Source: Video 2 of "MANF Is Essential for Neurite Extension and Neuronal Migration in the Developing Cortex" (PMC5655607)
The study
MANF (mesencephalic astrocyte-derived neurotrophic factor) is a protein resident in the endoplasmic reticulum. The authors compare wild-type mice with complete MANF knockout mice (Manf-/-), in brain sections and in cultured neural stem cells, to ask what MANF does in stem cell proliferation, differentiation and cortex development.

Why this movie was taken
To follow the morphology of living cells during differentiation. Neural stem cells from the telencephalon of E13.5 Manf-/- embryos were grown as neurospheres, dissociated, plated on laminin/poly-L-ornithine and kept for 1 day in growth medium. This was then replaced by differentiation medium without the mitogens EGF and FGF-2. Video 1 is the wild-type counterpart. The text places the videos between day in vitro 1 and 4; frame interval and exact start and end are not given. Recorded on a Cell-IQ system. Single greyscale transmitted-light panel, no fluorescent marker, no printed clock or scale bar. No added MANF is mentioned for this video.

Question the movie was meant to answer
How do the shape and arrangement of Manf-/- cells change, if at all, over time in differentiation medium?

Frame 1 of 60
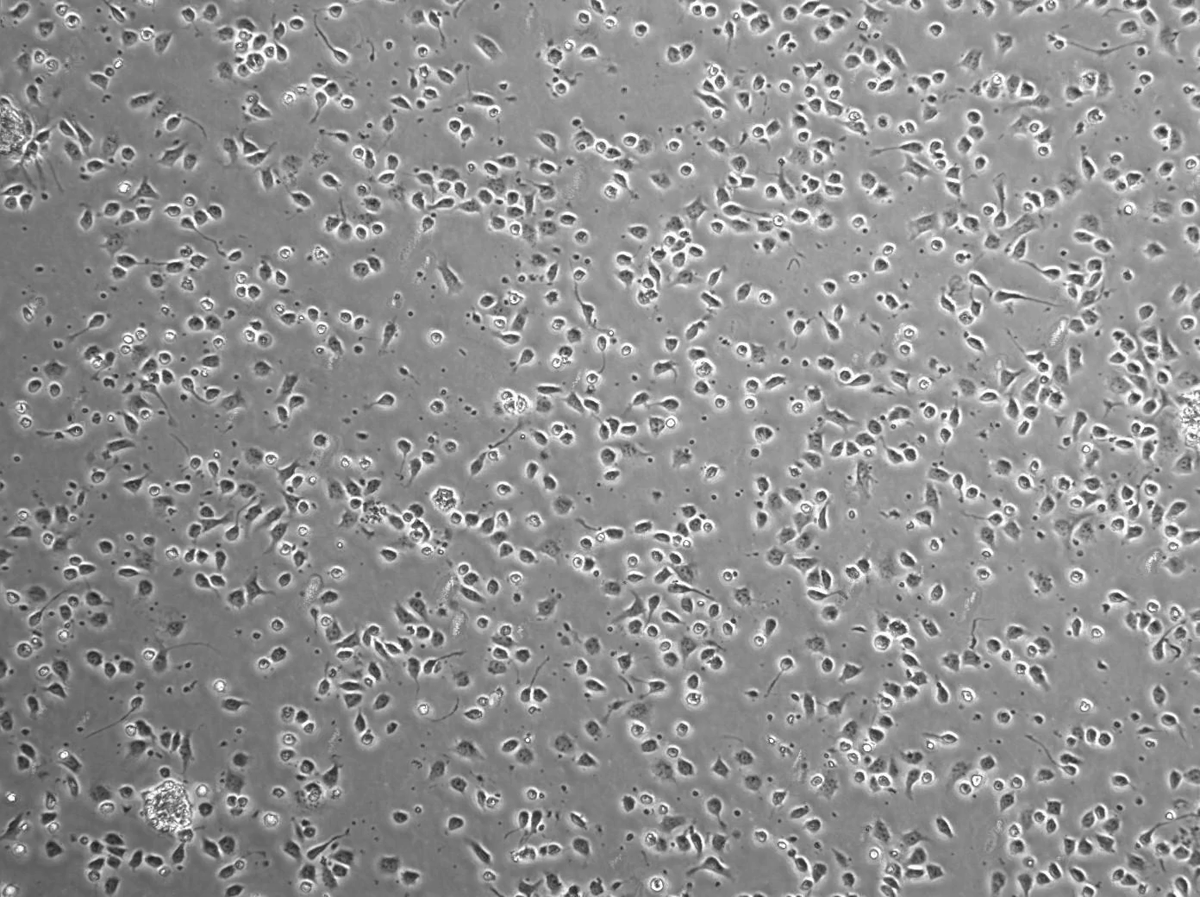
These are neural stem and progenitor cells from the E13.5 Manf-/- telencephalon, dissociated from neurospheres and anchored through integrins to laminin. EGF and FGF-2 normally keep such cells cycling; in other cultures, removing them lets progenitors leave the cycle and become neurons or glia, extending processes as actin and microtubules reorganise. That growth needs new membrane and secreted or surface proteins, all made through the ER, where MANF normally resides and helps limit protein-folding stress. The movie therefore asks whether cells without MANF can still remodel their shape and arrangement.

At the start, the population looks only slightly polarised. Most cells are single or in small loose groups, with compact round, teardrop or short spindle bodies and plenty of bare laminin between them. A minority already carry one long thin process, and a few are flattened and multipolar, so attachment and early outgrowth have begun without a connected network. Some phase-bright round cells may be dividing, weakly attached or dying; phase contrast alone cannot separate these. The few bright granular clumps are probably undissociated sphere remnants or dying aggregates, and the small dark specks are probably debris from dissociation. Fate cannot be assigned without markers, and any effect of MANF loss requires comparison with the wild type.

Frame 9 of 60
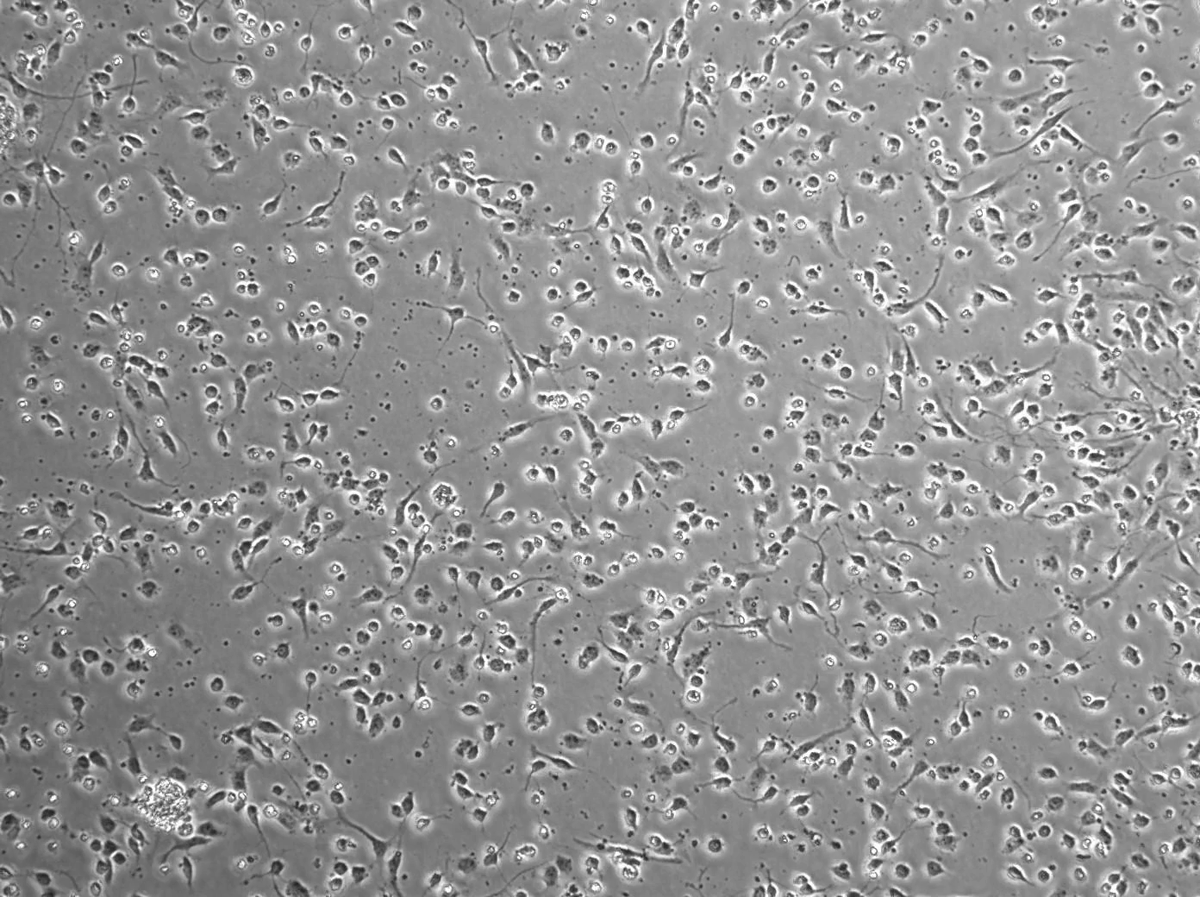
The Manf-/- cells are polarising and moving over the laminin, so loss of MANF does not prevent early shape change. A growing minority now have drawn-out spindle bodies with one or two processes several cell bodies long, and a few have branched, where most were compact before. Neighbours change from frame to frame, so these cells are probably migrating, with actin-driven leading edges gripping laminin while microtubules stabilise the trailing or growing process. Elongation alone cannot separate young neurons from radial glia-like progenitors.

The clumps at the two side edges now send long, fine processes outward, supporting living sphere remnants there; the granular clump at lower left shows no comparable radial outgrowth and may be less viable.

The response is uneven: many cells remain round or short, and small dark particles appear more numerous, perhaps from fragmenting cells. Phase-dark cell bodies are already about one fifth fewer than at the start, so loss, flattening or clustering is outpacing any division.

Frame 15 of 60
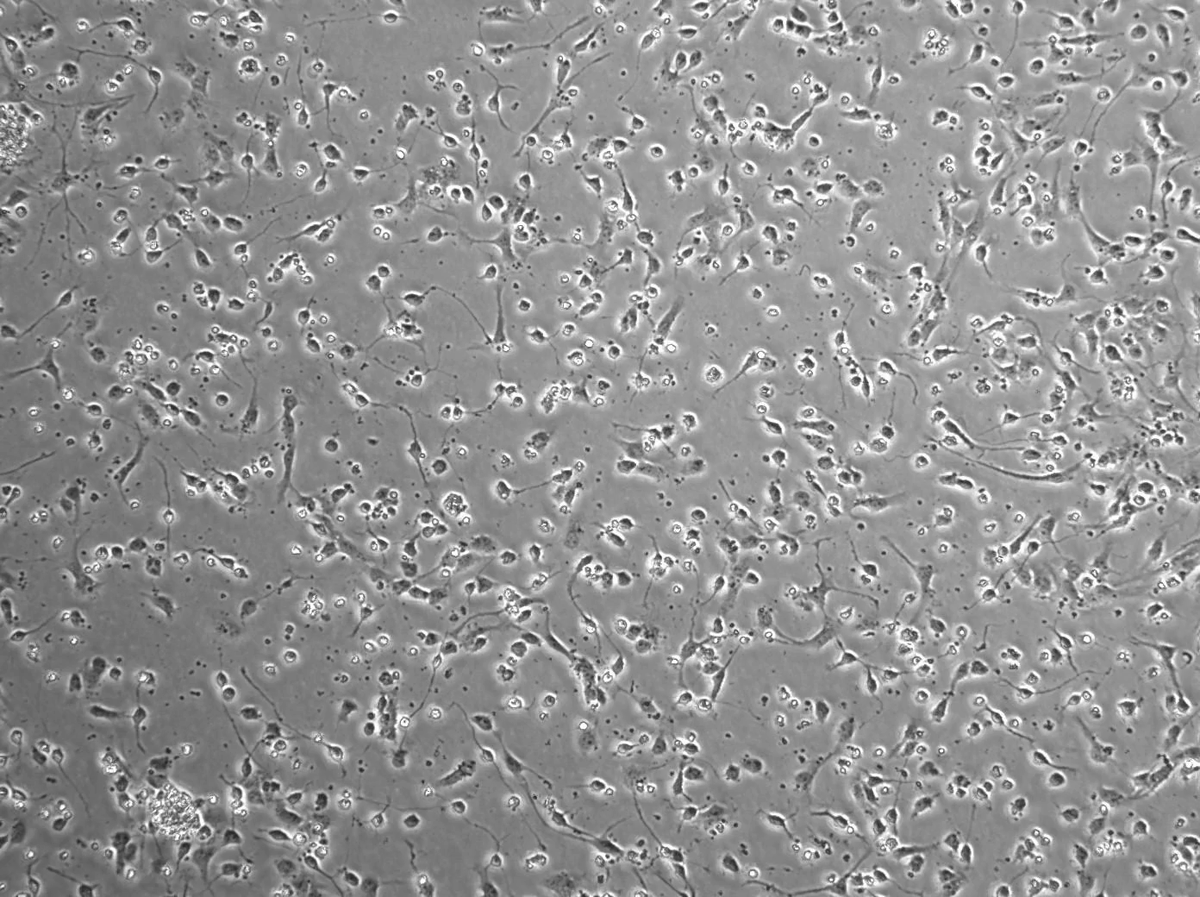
The Manf-/- cells are moving from simple polarisation toward contact with one another, while the population thins. More of them now have small bodies with thin processes many body lengths long, and several touch end to end or share a path, making short strands in the centre and lower part of the culture. Long processes change position and direction from one frame to the next, so these contacts are probably still exploratory: growth cones advance and retract on laminin while the cell body follows. A second form, flatter and broad with several thick arms, is also more evident, perhaps glial or progenitor-like, though shape alone cannot assign fate.

Not all cells take part. Bright, granular clusters of small spheres have become more common. One in the centre has stayed in place since the first frame while neighbours move past it, which suggests blebbing, dying cells. Phase-dark bodies have fallen by roughly another fifth, through death, clustering or flattening. The wild-type culture thins over the same frames too, so MANF loss is not needed to explain it; ordinary mitogen withdrawal is a simpler cause.

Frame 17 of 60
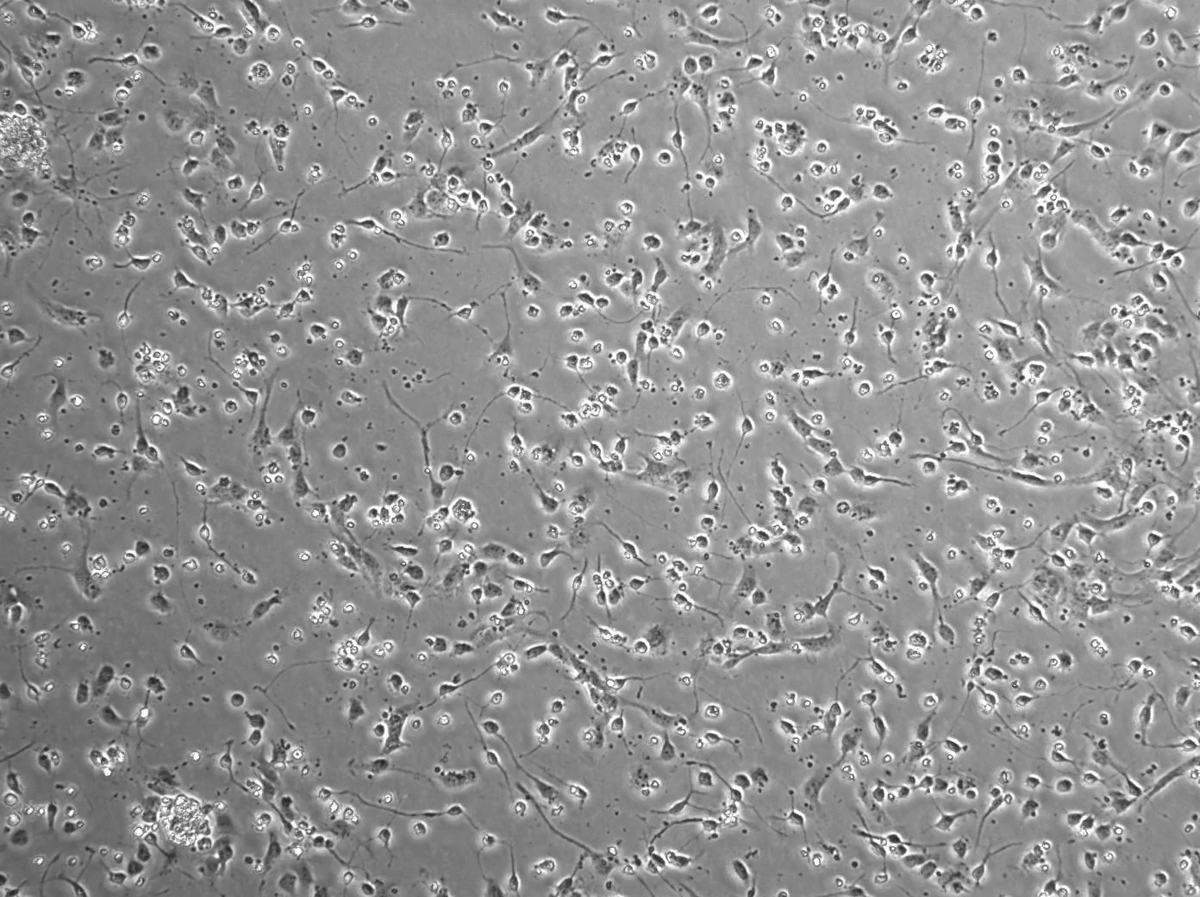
The Manf-/- cells keep searching for routes and partners rather than settling into a fixed network. Above the blebbing cluster in the centre, one elongated cell now has a long process that forks into two arms, with one arm ending near a round neighbour. Forked leading processes are known from migrating cortical interneurons, which remodel them to respond to guidance cues before the cell body follows (PMC7642122), but radial glia-like cells can also branch.

Below it, the curved processes that led into the diagonal strand are largely gone, while the strand's core of dark, elongated bodies remains. This supports exploratory contacts: individual processes come and go, but some cell groupings last, probably through cell-cell adhesion and grip on laminin.

The blebbing cluster itself has not moved, which fits dying cells. Many round cells and small clusters persist, and phase-dark bodies continue to become fewer, although the mix of forms has not clearly changed.

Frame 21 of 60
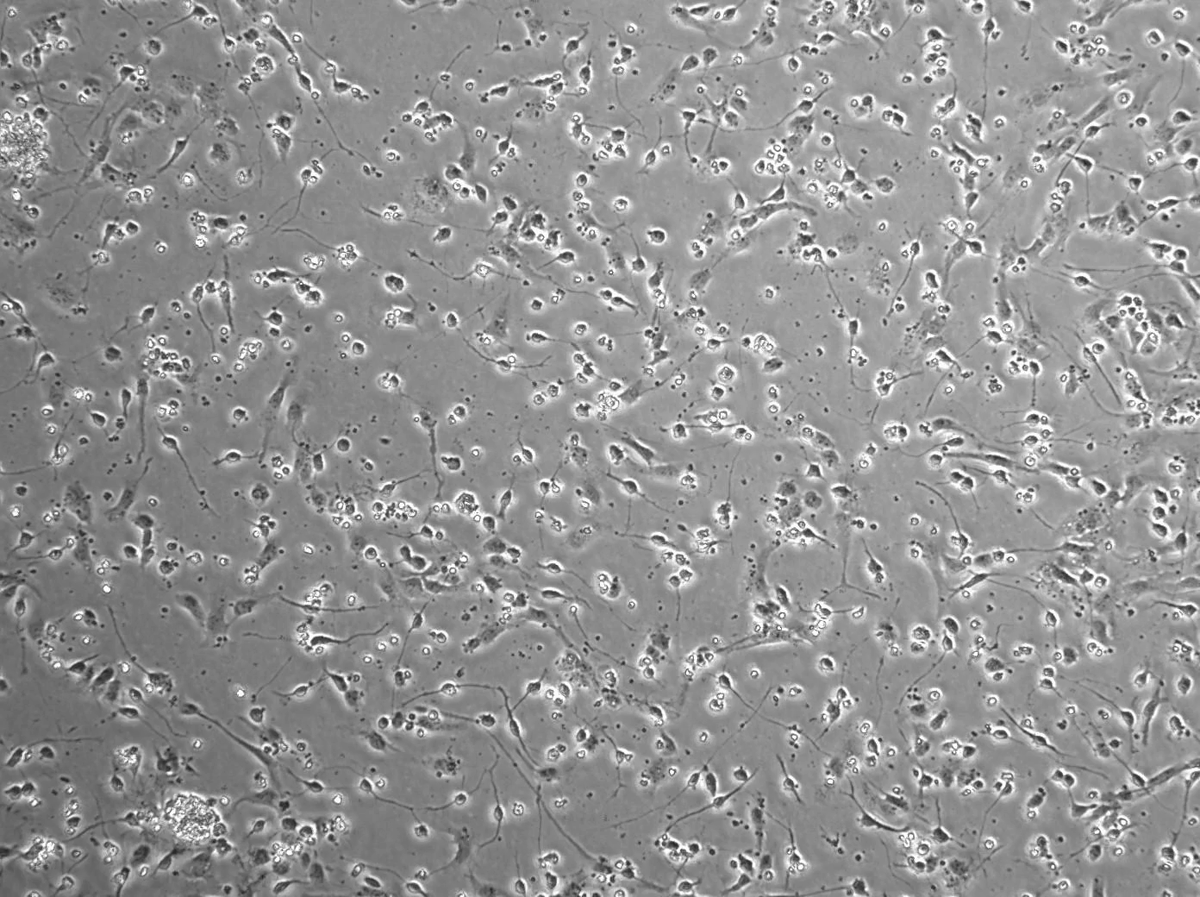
A Manf-/- cell now translocates along its own process. The forked cell above the blebbing cluster loses its arm toward the round neighbour and keeps the other. Its body, which lay beside the cluster, then climbs the shaft in successive frames by about three to four body lengths, so by now it sits at the upper end with a slender process trailing back to the cluster. One branch has therefore been chosen and the body has followed it, probably pulled by actomyosin and microtubule motors while the lower tip keeps its grip on laminin. The arm shortened mainly because the body moved into it. Migrating interneurons elsewhere also select a branch and then move the nucleus in that direction (PMC7642122), although shape alone cannot identify this cell.

The diagonal strand below has loosened into scattered cells and flat, granular patches, so my earlier suggestion that its core was a lasting grouping now looks wrong. Nearby, elongated cells align along long processes running down and to the right, perhaps using them as tracks as well as laminin.

The blebbing cluster and the spheres beside it stay in place, consistent with dying cells, and no stable network has formed.

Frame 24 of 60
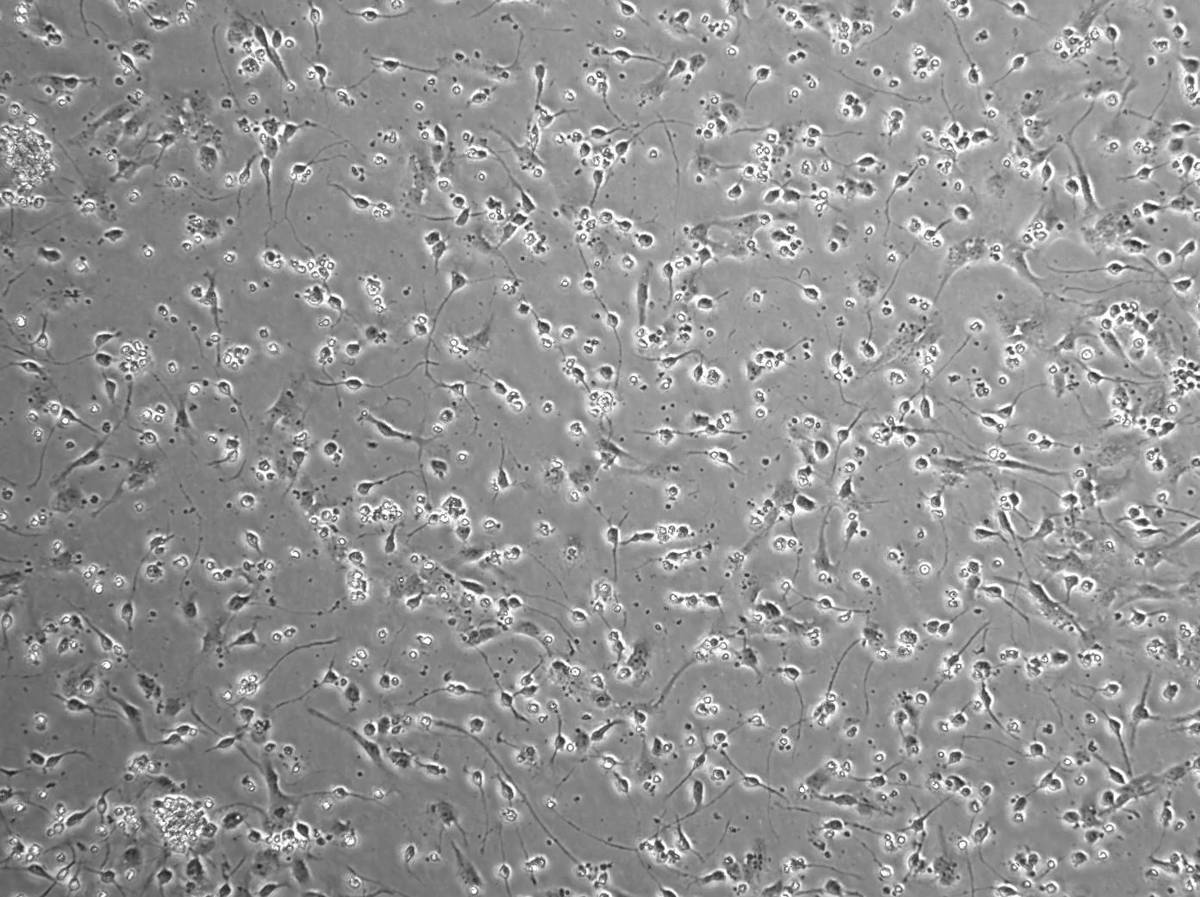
The Manf-/- cells are extending into open laminin and meeting there, but the contacts still turn over quickly. Above the blebbing cluster, a gap that held few long processes is first crossed by a thin bipolar cell. Several long, branched processes then meet and cross near one another, and by now the arrangement has changed again, with slender cells touching end to end down toward the cluster. This fits motile cells probing with growth cones and perhaps using neighbours' processes as guides. Touching does not show that they adhere firmly or form synapses.

The cell that climbed its process first spreads into a flat foot at the top while its trailing shaft still reaches the cluster. A body then lies partway down, and by now a long, thick process joins the shaft from one side. The lower anchorage therefore seems to outlast each position of the body, although another cell could have joined it.

The stout, aligned processes right of centre largely persist, probably because stronger adhesion or more stable microtubules hold them. The blebbing cluster stays put, while phase-dark bodies are still becoming fewer elsewhere.

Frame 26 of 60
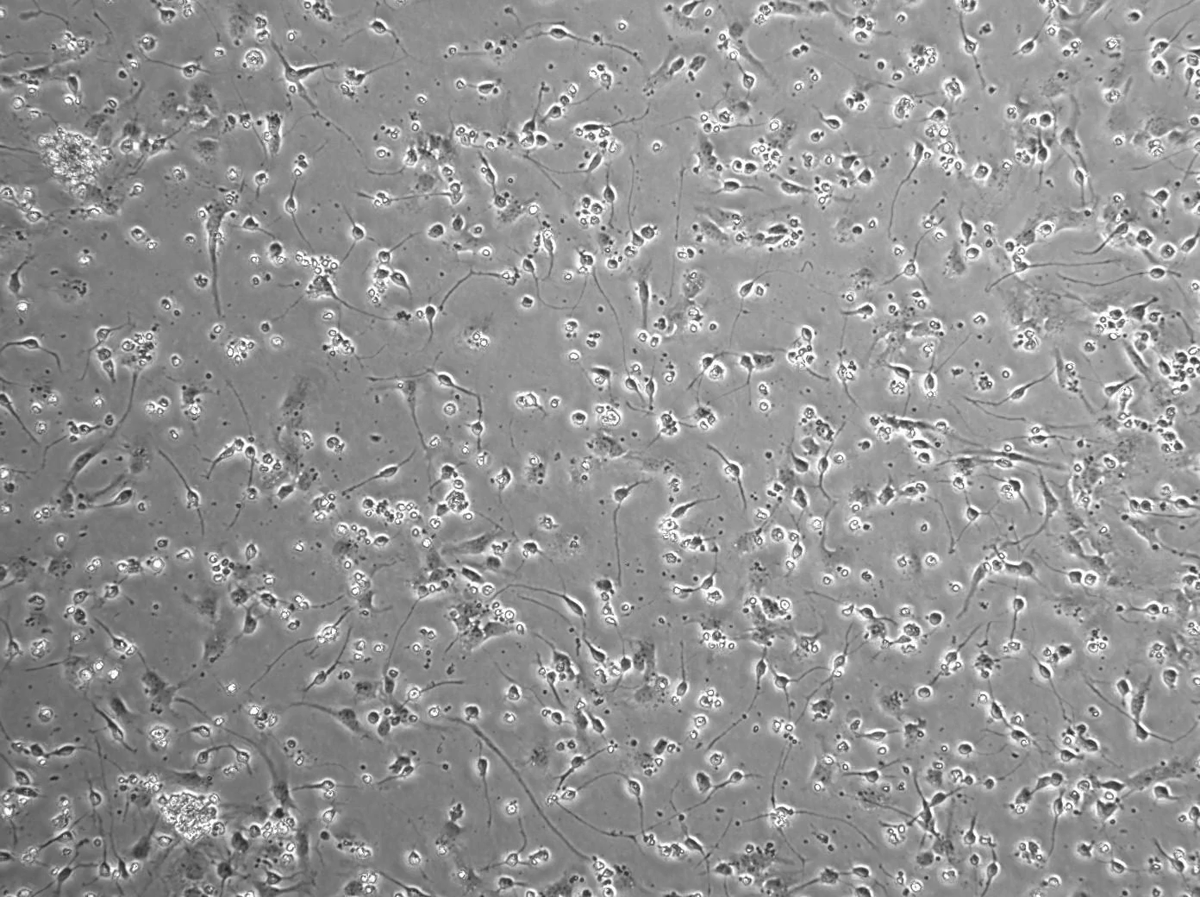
The Manf-/- cells now show movement on a larger scale: the living sphere remnant at the left edge has shifted inward as a unit by about two thirds of its own width, toward the attached cells beside it. The lower-left clump barely moved, so this is not a shift of the whole field. The remnant's cells probably pull together through outward processes gripping laminin and neighbours, with cell-cell adhesion holding the aggregate intact, although a loosely attached clump could also be dragged or drift.

Individual slender cells still rearrange quickly, and the end-to-end cells above the blebbing cluster have re-formed into a different pattern. By contrast, the long, thick curved process in the lower centre and the stout aligned ones right of centre persist. This strengthens the idea of two populations: mobile, thin-process cells, perhaps young neurons, and slower, broader cells, perhaps radial glia-like. The mix of shapes has not clearly changed.

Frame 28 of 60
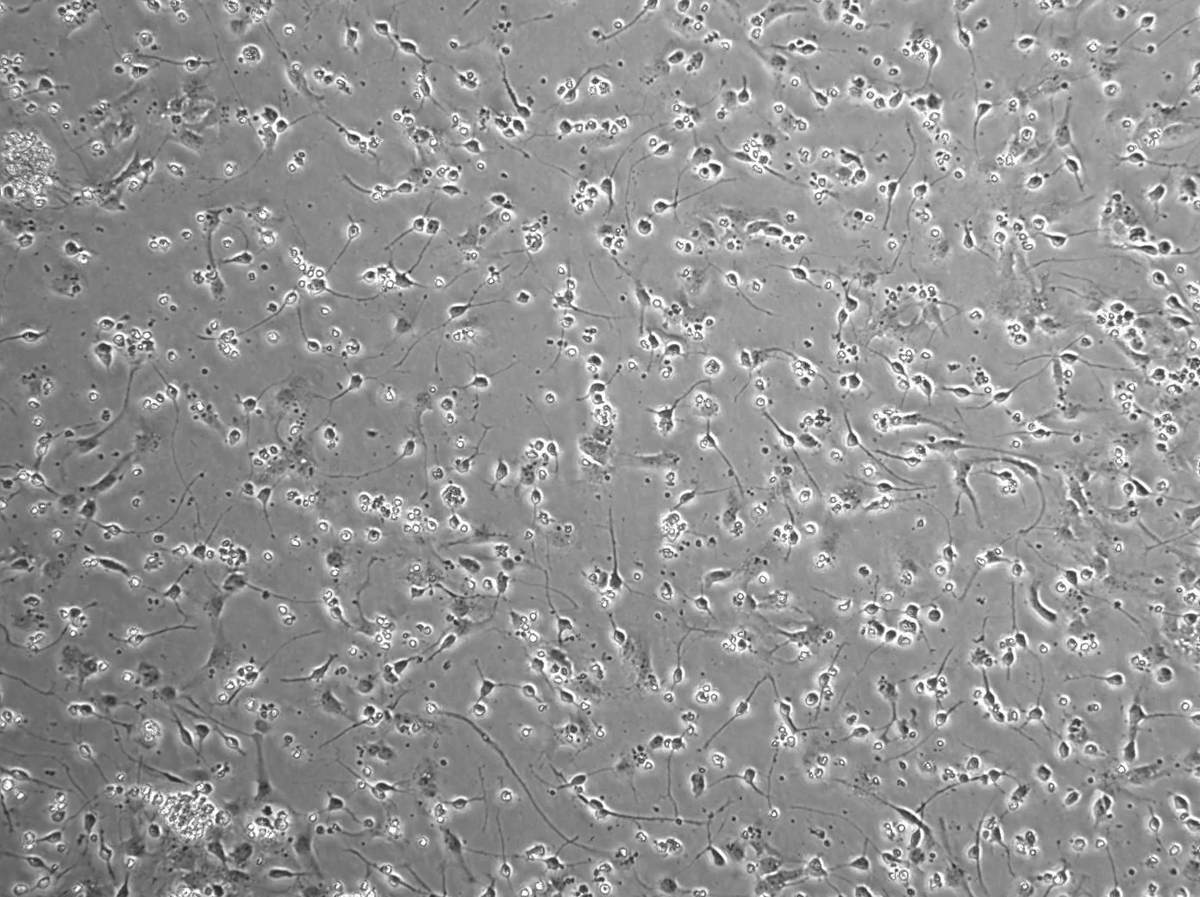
The living sphere remnant at the left edge has swung back outward, most of the way to where it began, so my earlier reading of a net pull inward no longer holds. Reversal fits an aggregate tethered by processes on several sides, with tension shifting as their grip on laminin or neighbours changes, though loose drift is still possible. The lower-left clump again stays put.

Just above that clump, the broad Manf-/- cells are remodelling too. One flat cell stretches into a long upright strap and ends beside a cell with a thin sideways process; another straightens its curved process into a stout shaft whose tip meets a long process from neighbouring cells. They change form while staying roughly in place, so "slower" describes their travel better than their shape. Such elongation could be radial glia-like, but needs markers.

The thick curved process in the lower centre persists, thin-process cells keep swapping neighbours, and overall density has not clearly changed.

